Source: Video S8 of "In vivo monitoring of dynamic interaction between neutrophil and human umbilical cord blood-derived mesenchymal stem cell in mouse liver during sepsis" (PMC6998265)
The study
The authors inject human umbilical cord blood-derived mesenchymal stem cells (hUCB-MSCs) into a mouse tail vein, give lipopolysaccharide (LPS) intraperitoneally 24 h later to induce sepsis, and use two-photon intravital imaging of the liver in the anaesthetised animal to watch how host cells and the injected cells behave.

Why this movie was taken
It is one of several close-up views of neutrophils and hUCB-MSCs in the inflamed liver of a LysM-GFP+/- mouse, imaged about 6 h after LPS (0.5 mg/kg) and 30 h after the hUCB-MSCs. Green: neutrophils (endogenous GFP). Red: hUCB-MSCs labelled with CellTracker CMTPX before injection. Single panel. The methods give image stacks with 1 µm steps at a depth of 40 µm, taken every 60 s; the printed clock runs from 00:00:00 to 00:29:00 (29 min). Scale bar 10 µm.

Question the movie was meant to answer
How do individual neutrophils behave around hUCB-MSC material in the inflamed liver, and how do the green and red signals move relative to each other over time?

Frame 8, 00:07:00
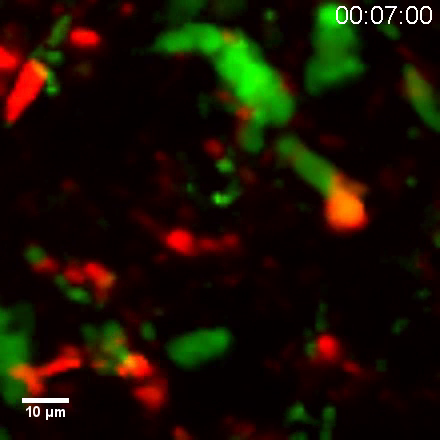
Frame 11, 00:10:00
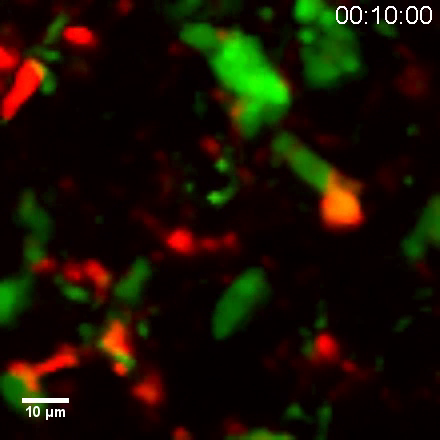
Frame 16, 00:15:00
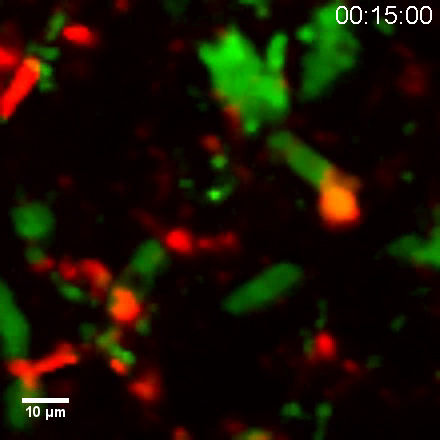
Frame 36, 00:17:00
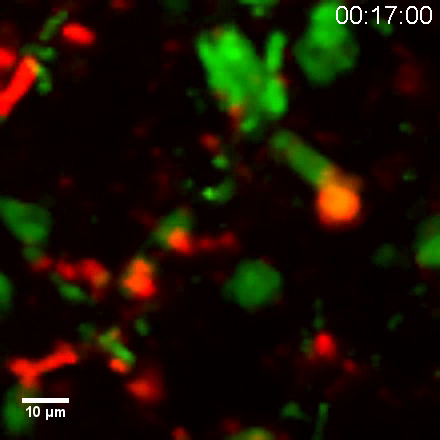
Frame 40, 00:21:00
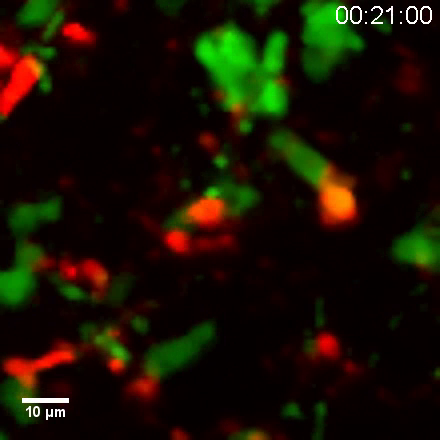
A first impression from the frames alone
A LysM-GFP cell detaches a 6-7 µm stem-cell fragment from a lodged clump and carries it about 75 µm. Seen: the CMTPX lump shifts at 7-8 min, holds, separates from a small bead and GFP sliver by 13 min, then moves with GFP-positive cytoplasm through several bends to 29 min, while most other CMTPX pieces stay put. GFP lies ahead of, around and behind the lump for most of the route. Inference: phagocytic uptake with transport is favoured over chance overlap. Its interest is that a neutrophil may clear and relocate stem-cell material rather than only touch it. Surface attachment or two cells in file remain possible.

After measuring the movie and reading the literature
Immune cell carries stem-cell debris across liver
In one inflamed mouse liver, one green-tagged immune cell, probably a neutrophil, moves about 75 µm with a 5-7 µm piece of stained stem-cell material from a lodged clump, an event the authors themselves filmed and reported.

What could not be shown comes first. No section through this cell is available, so whether the piece is inside it is untested. Nor does measurement show that the cell pulled the piece off: at 7-15 min green round the lump is no brighter than at the same spot 6 min before (42.0 against 39.6), and covers more of its edge at only 5 of 9 time points. The cell type is untested, as no neutrophil-specific stain was found in the Methods.

The transport is well supported. A lodged red body splits at 6 min; one part stays and the other shifts, pauses, and clears a small bead and green sliver by 12-13 min. It then moves to the end of the movie: 75.5 µm net, 88 µm of path from 7 min, 4 µm/min, 5-7 µm across. Of 10 red bodies present at 7 min it is the only one gone from its place at 29 min. From 16 min, green covers 0.74 of its edge against 0.17 and 0.10 at the same places 6 min earlier and later, and exceeds the earlier control at 14 of 14 points. Uncovered red pieces read almost no green. The green channel shows one elongated cell at 18-21 min with the lump over its rear half, which argues against two cells in file.

Inside or outside remains open. The green channel has no dark hole where the lump lies; the hole that is visible sits ahead of it. A flattened view can hide such a hole, so internalisation stays likelier than attachment, but not by much. At the end the carrier lies beside a spread green cell with its own outline, so no hand-off is claimed.

One further carrier was followed, in Video S9: a red body inside green moves about 41 µm in 15 min. S6 and sampled frames of S4 and S10 showed none, and S7 is a single time point. S4 is at low magnification, so dependence on LPS is untested.

The authors report this event in words and outline this very cell in Fig. 4c. The nearest independent study, in bone marrow, filmed human stem cells fragmenting, LysM-GFP cells taking up pieces and one carrier leaving. Another suggests label reaching the liver may be debris, so "material" or "debris" is the safer word. What is left as new is only distance, speed, size and timing for one cell.

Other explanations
1. Surface attachment or dragging, about 30%. For: no green void at the lump; thin neck to the front at 16-17 min. Against: green arc cover averages 0.74 and reaches 1.0 at 28-29 min, where neighbouring green cells may add to it. Not excluded.
2. Two cells in file, about 5%. For: narrow neck at 16-17 min. Against: one continuous outline at 18-21 min and again at 27 min.
3. Carrier is a monocyte or other LysM+ cell, about 20%; compatible with the main reading. For: dimmer than the upper clump; PMC3625565 suggested a monocyte for its dim carrier. No marker tests it.
4. The piece was already loose, or already in the cell, and was not pulled off, about 55%. For: the red body splits at 6 min, before transport; green round it at 7-15 min is no higher than before. Against: green gathers there at 5-7 min.
5. Free flow or chance overlap, below 3%. Against: 4 µm/min stop-and-go movement and 14 of 14 above control.
6. Drift, bleed-through or freeze frames, below 2%.

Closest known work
Nearest: PMC6998265 (source, opened), the same event. Left over: only numbers.
Nearest independent: PMC3625565 (opened). Human MSC in LysM-GFP mouse bone marrow fragments over 40 min, pieces are taken up by LysM-GFP cells, one carrier migrates away. Same kind of event; differs in organ, MSC source and dye, and fragmentation began before LPS.
PMC3458305 (opened): infused MSCs not recovered alive beyond the lungs; liver label may be debris or lie in phagocytes.
PMC6763726 (not opened; abstract opening seen): complement enhances MSC phagocytosis by monocytes.

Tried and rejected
First track jumped to the static bead at 21 min; its later values and its overlap control were discarded and redone. Moving-red index was not drift-corrected and is not used. First S9 track stopped after 7 points; a check replaces it, with the red body splitting in two at some frames. Hand-off to the spread cell: not supported, since outlines stay separate at 29 min. My earlier statement that green gathering supports pick-up is weakened by the 5 of 9 result.

